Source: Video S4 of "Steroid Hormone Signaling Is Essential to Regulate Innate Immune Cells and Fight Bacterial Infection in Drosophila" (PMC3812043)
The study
The authors block reception of the steroid hormone ecdysone in Drosophila hemocytes (macrophage-like blood cells) and examine their shape, movement, wound response and phagocytosis around the start of metamorphosis.

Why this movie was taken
It is the wounding test in a living prepupa of genotype HmlΔ>GFP, EcRB1DN, whose hemocytes express GFP and a dominant-negative ecdysone receptor (isoform B1). A control prepupa (HmlΔ>GFP) is filmed separately. A UV laser wounded the dorsal thoracic epithelium at 90 min after puparium formation (APF), near a 'sessile patch', a group of hemocytes attached under the epithelium. The box marks the wound (about 40 × 40 µm according to the methods). Single panel, greyscale; the bright signal is presumably hemocyte GFP, and the epithelium is not said to be labelled. Confocal time-lapse, one frame per minute; the printed clock is time APF, 90 to 230 min, starting immediately after wounding. Scale bar 20 µm.

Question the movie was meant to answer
How do hemocytes expressing the dominant-negative receptor behave after a nearby epithelial wound, in position, movement and shape?

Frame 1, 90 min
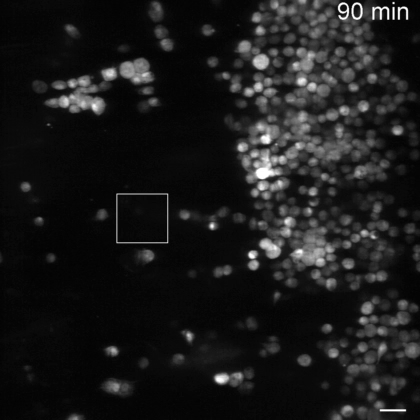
Hemocytes here are macrophage-like cells that patrol the blood space and, in the larva, also rest in sessile patches attached beneath the epithelium. In other work, the ecdysone pulse that starts metamorphosis switches them from quiet, rounded cells into spread, migratory, phagocytic ones, and damaged epithelium attracts them with signals such as hydrogen peroxide. In this prepupa, the Hml driver makes hemocytes express both GFP and a dominant-negative EcR-B1, which should occupy the receptor's DNA sites without activating target genes. The laser wound therefore asks whether cells that cannot read the hormone can still leave a patch, crawl and gather at damage.

Just after wounding, the hemocytes are still in a resting, larva-like state. Hundreds fill the sessile patch, most of them round, smooth-edged and about 8–9 µm across, with no obvious lamellipodia or long protrusions. Only a few are pointed or elongated, including some in a separate cluster lying in rows. The wound site holds no clear GFP-positive cell; a few single hemocytes lie close by, and the patch edge is roughly 60 µm away. The rounding probably reflects the blocked receptor, but wounding is too recent for a response, and one frame cannot show whether the cells are moving.

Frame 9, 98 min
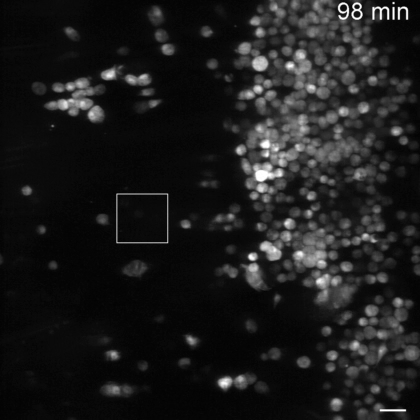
Eight minutes after wounding, the hemocytes show no recruitment. The wound stays empty, and most patch cells keep their neighbours and round, smooth outlines. The isolated cells flanking the wound shift only a few micrometres, mostly in one shared direction, which fits tissue drift better than chemotaxis.

The faster changes look passive. Blurred clumps of round GFP-positive cells appear in the gap between the patches, change position or vanish within a minute, and by 98 min lie against the patch's edge. Circulating hemolymph, stirred by body movements, probably carries them. In the separate cluster, two large round cells disappear one after the other without crawling away, so they may have detached or left the focal plane. The cell beside them bears short spikes from about 91 min that change from minute to minute, probably actin-based processes, so not every cell is inert.

One cell beside the wound now looks broader, with dark, vacuole-like spots, but has moved slightly away from the damage; spreading or a focus change could explain this. The quiet is consistent with the receptor block, though eight minutes is still early.

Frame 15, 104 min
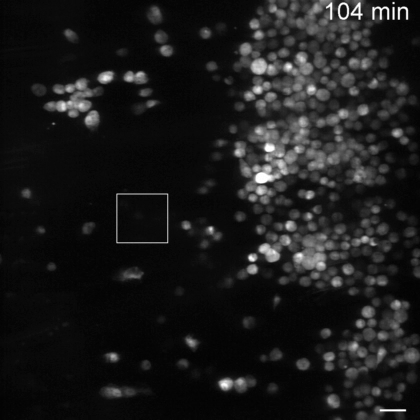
Fourteen minutes after wounding, the hemocytes still do not home to the damage: no GFP-positive cell enters the wound, and the patch remains mostly packed with round, smooth cells. The wound's two closest neighbours show that nearness alone does not produce attraction. The one facing the patch barely moves, while the one on the opposite side stays put until about 101 min, then travels roughly 10 µm away from the wound in three minutes. Nearby isolated cells hardly shift, so tissue drift cannot explain this; slow crawling or loosening into hemolymph flow could.

A few cells keep reshaping. One on the patch's wound-facing edge draws out from an oval into a spindle along the margin, the spiky cell in the separate cluster becomes smooth by 104 min, and the broad cell beside the wound becomes ragged and narrower. Some cytoskeletal capacity probably remains, though tilt or focus may contribute. Faint round cells in the gap regroup somewhat nearer the wound, but their minute-to-minute jumps still favour passive transport. Two large, diffuse bodies at the patch margin vanish by 100 min, too quickly for crawling; they were probably carried away or out of focus.

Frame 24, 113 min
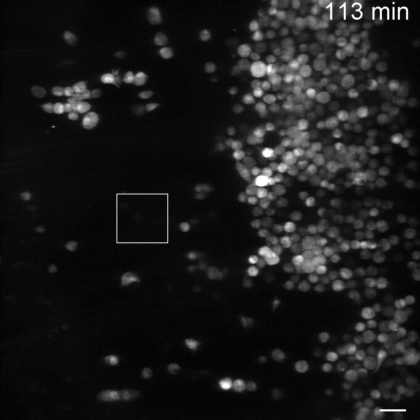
Twenty-three minutes after wounding, the hemocytes show partial, undirected motility rather than a wound response. No GFP-positive cell enters the wound, and the neighbour facing the patch holds its place apart from slight drift. The opposite neighbour travels almost 20 µm farther away, at roughly 2 µm/min. It moves gradually and elongates along the way, which favours active crawling over the hemolymph transport I left open earlier. If so, the receptor block spares some locomotion, and what is missing in this cell so far is orientation toward damage.

Cell-shape control also persists in a minority. The cell in the separate cluster that had lost its spikes grows fine, branched projections again by about 110 min, probably actin-based processes, although cell damage could look similar. The spindle-shaped cell at the patch edge keeps its form. The broad cell near the wound loses its tapered end and compacts.

The patch stays mostly round and packed. A cell-sized gap opens inside it between 112 and 113 min, too abruptly for crawling; loosely held cells were probably displaced. Faint cells outside its edge keep regrouping without accumulating at the wound.

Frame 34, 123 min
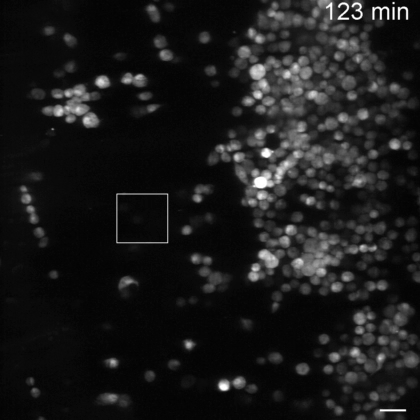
Thirty-three minutes after wounding, the hemocytes still show no recruitment: the wound holds no clear GFP-positive cell, and its patch-facing neighbour only drifts slightly. The opposite neighbour keeps moving away, covering roughly another 20 µm in small steps, and by 123 min touches the end of a row of cells far behind the wound. This strengthens the case that some cells can crawl without orienting to damage.

The abrupt change at 116–117 min is probably more apparent than real. Round cells beside the patch edge, in the gap and along that row become bright together, but many already lay there faintly. Three row cells brighten two- to threefold in place within one minute, while the separate cluster stays the same. A body movement probably brought this tissue into focus; hemolymph may have delivered the row's other cells. It is not directed migration.

The branched cell becomes smooth and round in the same window, so its projections may have retracted or been obscured. The broad cell changes more gradually into a crescent around a dark space, and from about 121 min a faint body shows at its hollow side, so it may partly cover another cell. Most patch cells stay round and packed.

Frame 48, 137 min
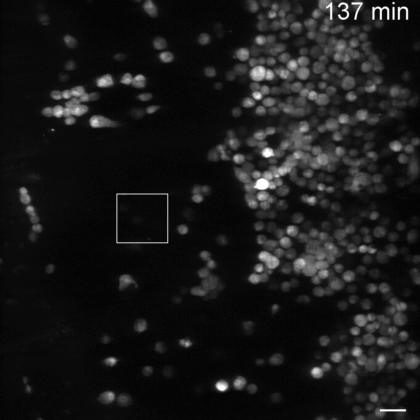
Forty-seven minutes after wounding, hemocytes still fail to gather at the damage, and the wound remains free of clear GFP-positive cells. The patch-facing neighbour is only about 3 µm nearer, too little to count as homing. The opposite neighbour slips against the row's last cell, is hidden by it at 126–129 min, and then seems to rest at the row's end, so its crawling pauses.

Some cells can polarise. In the separate cluster, a large round cell tapers by about 128 min, and by 137 min it has a process roughly 10–15 µm long. Its body has shifted several micrometres the same way, so this may be a leading protrusion, though a body sliding along its attachment would look similar. The process points well off the direct line to the wound.

The faint body beside the crescent cell slides out from under it and becomes a separate round hemocyte, roughly 20 µm farther from the wound after ten minutes. The crescent had therefore probably been covering or touching a neighbour rather than engulfing it; its dark space remains.

Blurred cells fill the channel between the patches at 125 min, are gone from there by 128 min, and regroup briefly elsewhere. This again suggests hemolymph transport. Most patch cells stay round and in place.

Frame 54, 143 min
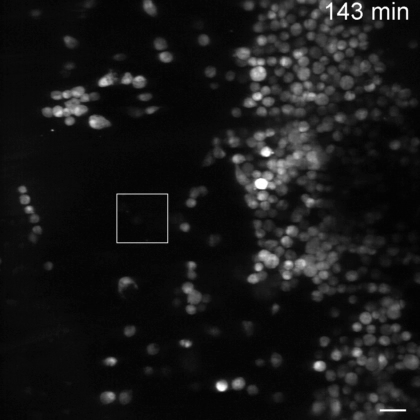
Fifty-three minutes after wounding, the hemocytes can still remodel their shape but do not turn this into migration toward damage. The tapered cell in the separate cluster pulls most of its long process back and becomes teardrop-shaped, while its body barely moves. That favours a transient protrusion that gained no traction over the leading edge of a migrating cell. A neighbour in the same cluster becomes ragged, with fine projections, and the crescent cell again partly encloses a distinct dark space.

The wound holds no clear GFP-positive cell, and its patch-facing neighbour gives back about 1 µm of its small approach. Loose cells in the gap rearrange from a clump into a column roughly 10 µm closer to the wound side, but they stay round, so passive drift remains likelier than homing.

From about 140 min the patch's far side dims region-wide. Some cells remain faintly visible in place, so this probably reflects tissue tilting out of focus rather than dispersal.

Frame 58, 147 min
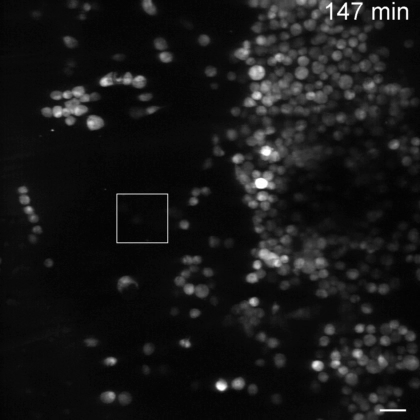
The loosely held hemocytes are being redistributed in bulk while the anchored ones stay put, and neither group responds to the wound. Between 145 and 146 min, round cells joining the two parts of the patch vanish together, leaving a gap, while bright cells at the patch edge hold position. By 147 min a diffuse clump appears in the channel, and the loose column there spreads into an open group. A single cell below the wound also seems to jump about 30 µm sideways in one minute, far faster than the roughly 2 µm/min seen earlier. Hemolymph pushed by a body movement probably carries them. The patch's deeper dimming spreads more gradually, which still fits a change of focus.

The tapered cell in the separate cluster has withdrawn its process and rounded up, confirming a transient protrusion, while its ragged neighbour now seems to reach a thin bridge toward the next cell. The crescent cell and the patch-facing neighbour barely change, and the wound remains empty.

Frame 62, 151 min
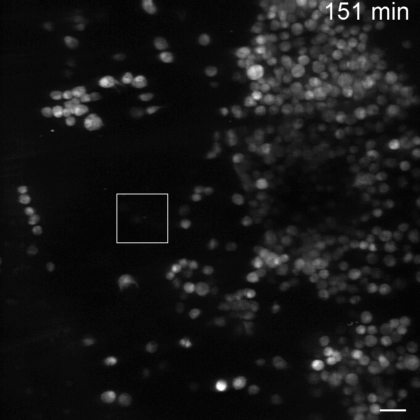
The hemocytes remain unrecruited, but one resumes crawling. Far behind the wound, the dim cell at the end of the row, probably the wound's former neighbour, detaches after 147 min and moves about 12 µm in four minutes, becoming broad and irregular. Its path does not bring it closer to the wound.

The patch's middle part seems to sink from the focal plane while still shedding some loose cells. The brightest edge cell fades over 149–151 min without moving or fragmenting, and its neighbours dim with it. That fits tissue tilt better than cell death or loss of GFP, especially as cells on the patch's far side become clearer. Several cells below it disappear abruptly between 149 and 150 min, so some may have been swept off by hemolymph, which weakens my earlier view that the whole edge was anchored.

In the channel, the diffuse clump settles into short rows of round cells, probably lodged in folds. The open group nearer the wound shifts several micrometres toward the wound side, mostly within one minute, again more like passive transport than homing.

In the separate cluster, the ragged cell rounds up and its bridge shrinks to a thin tail. The crescent cell becomes more pointed without travelling. The wound holds no clear GFP-positive cell.

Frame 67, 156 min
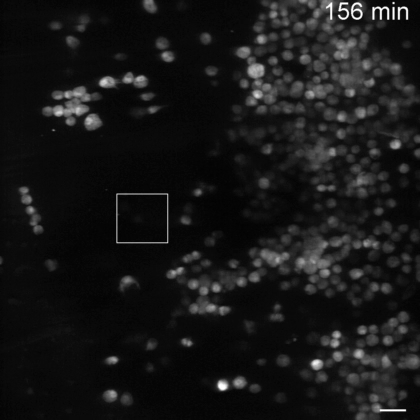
One hemocyte keeps crawling behind the wound, while loosely held cells are moved around in bulk, and the wound recruits none of them. The cell that left the row travels on at about 3 µm/min, changing shape each minute, touches the next isolated hemocyte at 153–154 min, and overlaps it by 155 min. Gradual progress while its neighbours stay still favours crawling over flow.

The rows that had settled in the channel bunch up by 152 min and are gone by 153 min, so my suggestion that they were lodged in folds holds only briefly, if at all. A diffuse clump reappears at 154 min. By 155 min, round cells bridge the patch edge and the open group near the wound, with another short row beneath. This looks like a stream toward the damage, but it forms in one or two minutes without elongated cells, and its front comes no closer to the wound. Hemolymph flow, with cells catching on one another, probably explains it better than chemotaxis.

Two round cells at the patch's wound-facing edge vanish between 153 and 154 min, while cells deeper in its middle part reappear, again mixing displacement with focus change. The patch-facing neighbour slides about 3 µm alongside the wound, not into it.

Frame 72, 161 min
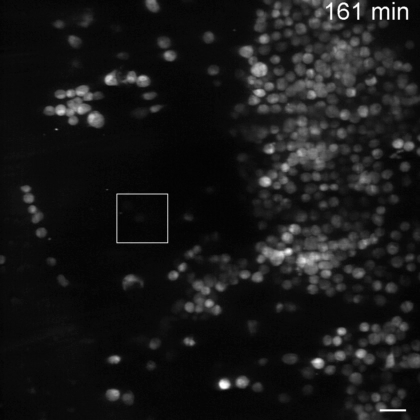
Seventy-one minutes after wounding, the hemocytes still move and reshape without homing, and the wound holds no clear GFP-positive cell. The clearest mover lies on the wound's far side from the patch. The crawling cell that came from the row appears to pass over the isolated hemocyte it had touched: the overlapped pair resolves into two by 157 min, one stays exactly where the isolated cell had been, and the other moves on about 10 µm by 161 min. An exchange of cells cannot be excluded, but nothing here suggests division. The path so far runs past the wound rather than toward it.

The stream in the channel has now lasted five minutes, so its cells may be loosely lodged, but its front has not advanced. The patch-facing neighbour dims almost in place while the patch's middle brightens, mostly cell by cell in position, which suggests tissue tilt rather than cells leaving or arriving. The crescent cell broadens. In the separate cluster, a tailed cell becomes angular and ragged beside its neighbour, another shape change without travel.

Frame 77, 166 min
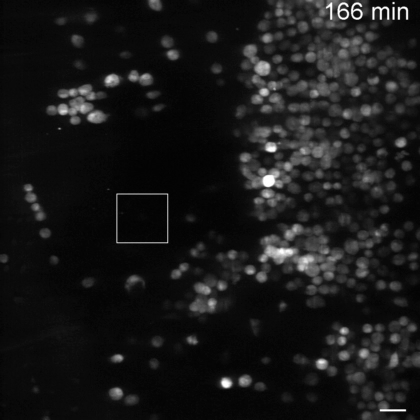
The hemocytes still have a capacity for slow travel, and the mobile cell on the wound's far side begins to close on the damage. It covers another 17 µm or so beyond the shared tissue drift, in fairly even steps of 3–4 µm per minute, while the cell it passed stays behind. Such steady, solitary progress favours crawling over hemolymph pulses, though gentle flow remains possible. Roughly two thirds of this path brings it nearer the wound, but its heading lies beside the wound, toward the crescent cell, so this is only weak evidence for homing.

At the patch's wound-facing edge, a round cell brightens sharply in place by 163 min, and faint neighbours emerge around it by 164 min. It is probably the edge cell that faded around 150 min, supporting tissue tilt over death or GFP loss.

In the separate cluster, the ragged cell becomes rounder and a large neighbour grows a short point, again without travel. The channel cells bunch further without advancing, and the wound stays empty.

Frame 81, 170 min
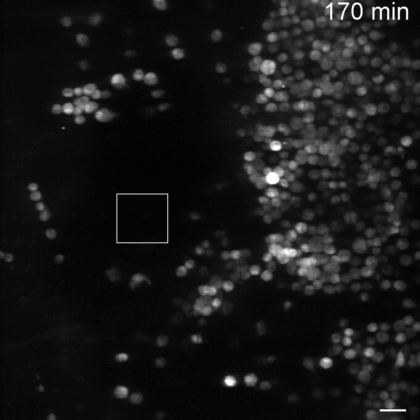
The hemocyte on the wound's far side keeps travelling, covering about 15 µm beyond the shared tissue drift, and it now seems to change shape as it goes. From 167 min it is dimmer, broader and more irregular, which could mean it is spreading as it crawls, although losing focus would look similar. About three quarters of this path, some 12 µm, brings it closer to the wound, and its course bends toward the damage without slowing. It is the best candidate for attraction so far, though it is still nearly 50 µm from the wound's centre and its route is curved, so homing remains a suggestion. The tissue slides about 4 µm under the fixed box, so short distances are approximate.

In the separate cluster, the short point on a large cell lengthens into a tapered process, while its body hardly moves relative to its neighbours. The crescent cell mostly drifts, with one arm drawn thinner.

The channel cells do not advance. Elongated blurs on the patch's far side by 170 min probably record displaced cells. The wound stays empty 80 minutes on.

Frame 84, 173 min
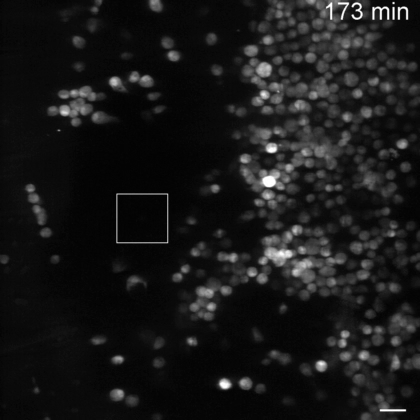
The mobile hemocyte on the wound's far side now moves more convincingly toward the damage, though it remains outside and largely alone. It advances about 12 µm relative to the drifting tissue, mostly wound-ward, so some wound attraction may survive the receptor block. It is faint and irregular, so crawling remains probable rather than certain.

Loose cells shift in a separate, abrupt event. Between 171 and 172 min the tissue slides about 3 µm, and hemocytes appear or become clearer together beside the patch, below the wound and across the lower gap. A body movement driving hemolymph and altering focus explains this better than recruitment; the patch-facing neighbour merely drifts.

In the separate cluster, another large cell grows a short tail while the tapered cell keeps its process, again without obvious body travel. The crescent cell opens into a wider arch around its dark space, strengthening the vacuole or partial-enclosure interpretation without showing engulfment.

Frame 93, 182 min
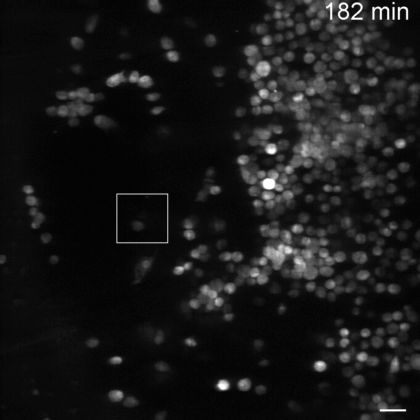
The first hemocyte reaches the wound about 90 minutes after injury. The mobile cell from the far side covers about 35 µm in nine minutes, reaching the wound's border by about 178 min and lying well inside by 182 min. This directed course, against a slight opposite tissue drift, favours active homing. Followed back through two brief overlaps with other cells, it is probably the same hemocyte that sat beside the wound at the start, crawled away and paused at the row. Wound orientation is then delayed in this cell rather than absent. The cell is faint and roundish, so its attachment and depth remain uncertain.

The crescent cell also changes state between 178 and 180 min: its arch gives way to a spread, spindle-like body with a thin process at each end, shifted about 10 µm closer to the wound. It probably gained adhesion and polarity, perhaps because signalling block is incomplete.

These remain exceptions among hundreds of cells. The patch stays round and packed, the patch-facing neighbour stays put, and the channel's front hardly advances. In the separate cluster, tails shorten or reorient without travel. The patch's middle blurs after 180 min, probably through tissue tilt.

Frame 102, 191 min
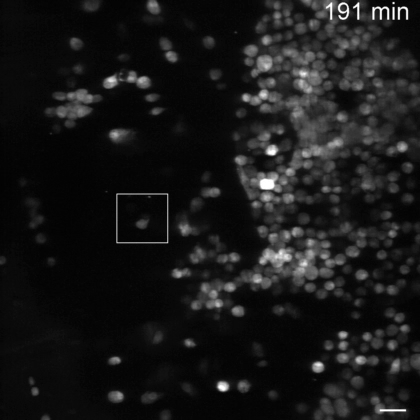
A few hemocytes now show real motility, and the wound keeps the one it gained. That cell wanders about 13 µm across the damage and back over 182–191 min, becoming more angular without leaving. This favours attachment and local searching over passive drift.

The former crescent cell does not stay. It shortens from a spindle into a compact body, moves past the wound at roughly 3 µm/min toward the patch, and is lost among the channel cells by about 190 min. Its earlier approach was therefore not lasting recruitment.

In the separate cluster, a tailed cell at last travels. It covers about 17 µm with its blurred, drawn-out side in front, ending perhaps 13 µm nearer the wound, so some processes there can gain traction. At the patch edge, the spindle-shaped cell that has long lain along the margin seems to stretch into a thin, straight-sided wedge by 191 min, probably by spreading, but not toward the damage.

Late or incomplete escape from the receptor block could explain these few cells. Most patch cells remain round, and their blurring and small rearrangements still fit tissue movement, as does the dimming in place of the whole row behind the wound.

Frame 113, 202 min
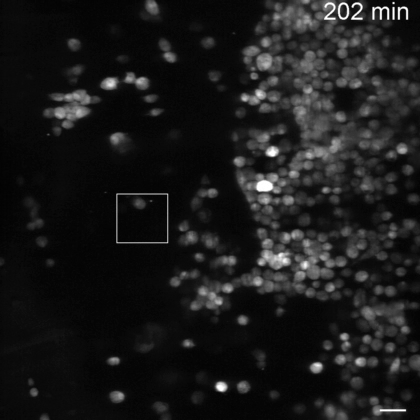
The single recruited hemocyte keeps crawling but does not settle in the middle of the wound. From 191 to about 198 min it travels roughly 15 µm to the damage's edge on the side of the separate cluster, at about 2 µm/min and apart from tissue drift, then stalls and becomes rounder. This still fits active searching, but weakens the idea of stable retention.

Other travel is also short-lived. The travelling tailed cell from the separate cluster stops. Its blurred side turns partly toward the wound, but its body advances only a few micrometres. The wedge at the patch edge keeps its straight, thin outline, so that cell holds its stretched shape without leaving. In the separate cluster, a dark, thin-rimmed body between two bright cells disappears by about 198 min; engulfment, rupture or a focus change could explain that.

A blurred clump arrives abruptly beside the patch at 196 min and shifts along its edge by 198 min, probably carried by hemolymph. The channel cells regroup without advancing, and most patch cells stay round, so recruitment remains limited to one cell.

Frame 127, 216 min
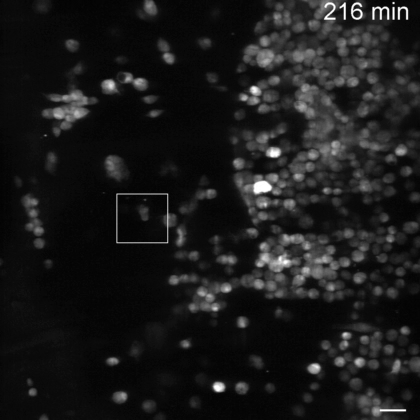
Wound-directed behaviour is spreading slowly to a few more hemocytes, though recruitment remains sparse 126 minutes after injury. The recruited cell leaves the wound's edge, crawls about 16 µm to its middle by 209 min, then turns partly back and becomes narrower and irregular, so local searching continues and its earlier stall was only a pause.

The tailed cell from the separate cluster resumes travel. It covers roughly 22 µm toward the wound at 1–2 µm/min, enlarging into a broad, grainy body whose near edge is now about 10 µm from the damage. Steady progress plus apparent spreading favours active homing, though defocus may exaggerate its size. The channel's front also advances for the first time: by 214 min one rounded cell lies at the wound border, and fine threads beside it reach into the wound, which favours crawling over passive drift.

In the separate cluster, a dark body is visible again from about 206 min, with a thin rim continuous with one bright cell. If it is the same one, rupture no longer explains its earlier loss; a large vacuole or an unlabelled body held by that cell is likelier. A blurred clump beside the patch vanishes between 207 and 209 min, probably displaced by hemolymph, while most patch cells stay round and packed.

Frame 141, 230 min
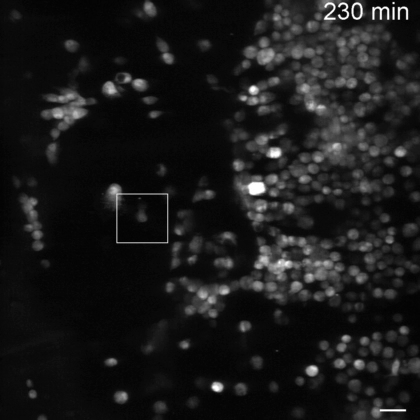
The receptor-blocked hemocytes end the movie with a late, small wound response: one cell stays inside and a second arrives. The resident cell shifts only several micrometres within the damage and draws out a tail by 225 min, so it is probably attached and still searching. The broad cell from the separate cluster crawls about 18 µm farther at just over 1 µm/min. By 230 min its compact body sits at the wound's corner, with a faint, fringed veil reaching over the damage. That veil may be a lamellipodium, although blur could exaggerate it.

The advance of the channel's front did not last. Its leading cell crosses the border at 217–218 min behind thin processes that reach ahead of it, lies inside from about 218 to 221 min, then leaves by 223 min to rejoin the others. It probably crawls, but the wound does not hold it. Several channel cells become angular or elongated, perhaps gaining adhesion. In the separate cluster, the dark body stays enclosed by its rim.

Most patch cells remain round and packed 140 minutes after injury. Here, receptor block accompanies weak recruitment rather than abolished motility; attributing this to lost ecdysone signalling requires the control. Incomplete block could explain the few responders.

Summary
Hemocytes can reach damage by crawling or be carried by hemolymph. Ecdysone normally promotes their spread, motile state at metamorphosis, according to other work (PMC3863427). Here GFP-positive hemocytes express a dominant-negative receptor, and at 90 min hundreds sit round and packed in the sessile patch.

Until about 178 min the wound holds no clear hemocyte. Some cells extend processes (tapered cell, 128–143 min) or travel without clear orientation: the wound's neighbour on the side away from the patch crawls off from about 101 min and rests at a row of cells from about 123 min. Groups of round cells shift within one or two minutes (145–155 min), probably pushed by hemolymph; tissue tilt brightens or dims others in place (the row at 117 and after 183 min, the patch at 140–165 min).

From 147 min a cell leaves that row, probably the same neighbour, and after about 161 min it closes on the wound. It reaches the border at about 178 min, is well inside by 182 min, and continues to wander in the wound. A second cell, from the separate cluster, travels in stages after 182 min and reaches the wound's corner by 230 min. Most patch cells remain round throughout.

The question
The receptor-expressing hemocytes mostly keep their places and round shapes, and respond to the wound late and sparsely. The patch shows no directed migration, and the wound is empty at 90, 137 and 156 min. One cell is inside at 182 min; at 230 min one is inside and another at its corner. A channel cell enters only briefly, at about 218–222 min. A minority can polarise, crawl and probably home, so motility is reduced or rare, not abolished.

The movie answers the descriptive question clearly for position, but partly for movement and shape, because flow and focus shifts mimic both. In the paper's control movie, cells near the wound are already spread and veiled at 90 min, three or four overlap its border at 230 min, and a dense group fills much of it only by 270–290 min. At matched times the shapes therefore differ more clearly than the numbers at the wound, and this movie stops before most control recruitment. One animal of each kind, with wounds set differently among the cells, cannot fix the size of the effect.

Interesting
1. The two lasting responders come from outside the patch. One probably began beside the wound, crawled away and returned about 80 min later, so the ability to move came before orientation. Late escape from the block, or a late signal, could explain this. The path is fairly sure despite two overlaps with other cells; the cause is a guess. An ecdysone-response reporter, imaged live with the dominant-negative receptor, could compare responders with patch cells.

2. Cells in the separate cluster repeatedly extend and withdraw processes while their bodies stay put, and one later travels. Protrusion may work while adhesion or traction fails. Moderately sure, since focus affects outlines. Imaging labelled actin with integrin or talin, in mutant and control cells, would test this.

3. Loose round cells build up in the channel beside the wound from about 147 min and are still there at 230 min, yet only one enters, and briefly. In larvae, wounds are known to catch hemocytes by adhesion and make them spread (PMC8728012); these cells pass close by without being held. Passive arrival is likely, failed capture a guess. Tracer beads in hemolymph and deeper z-stacks could separate flow, folds and attachment.

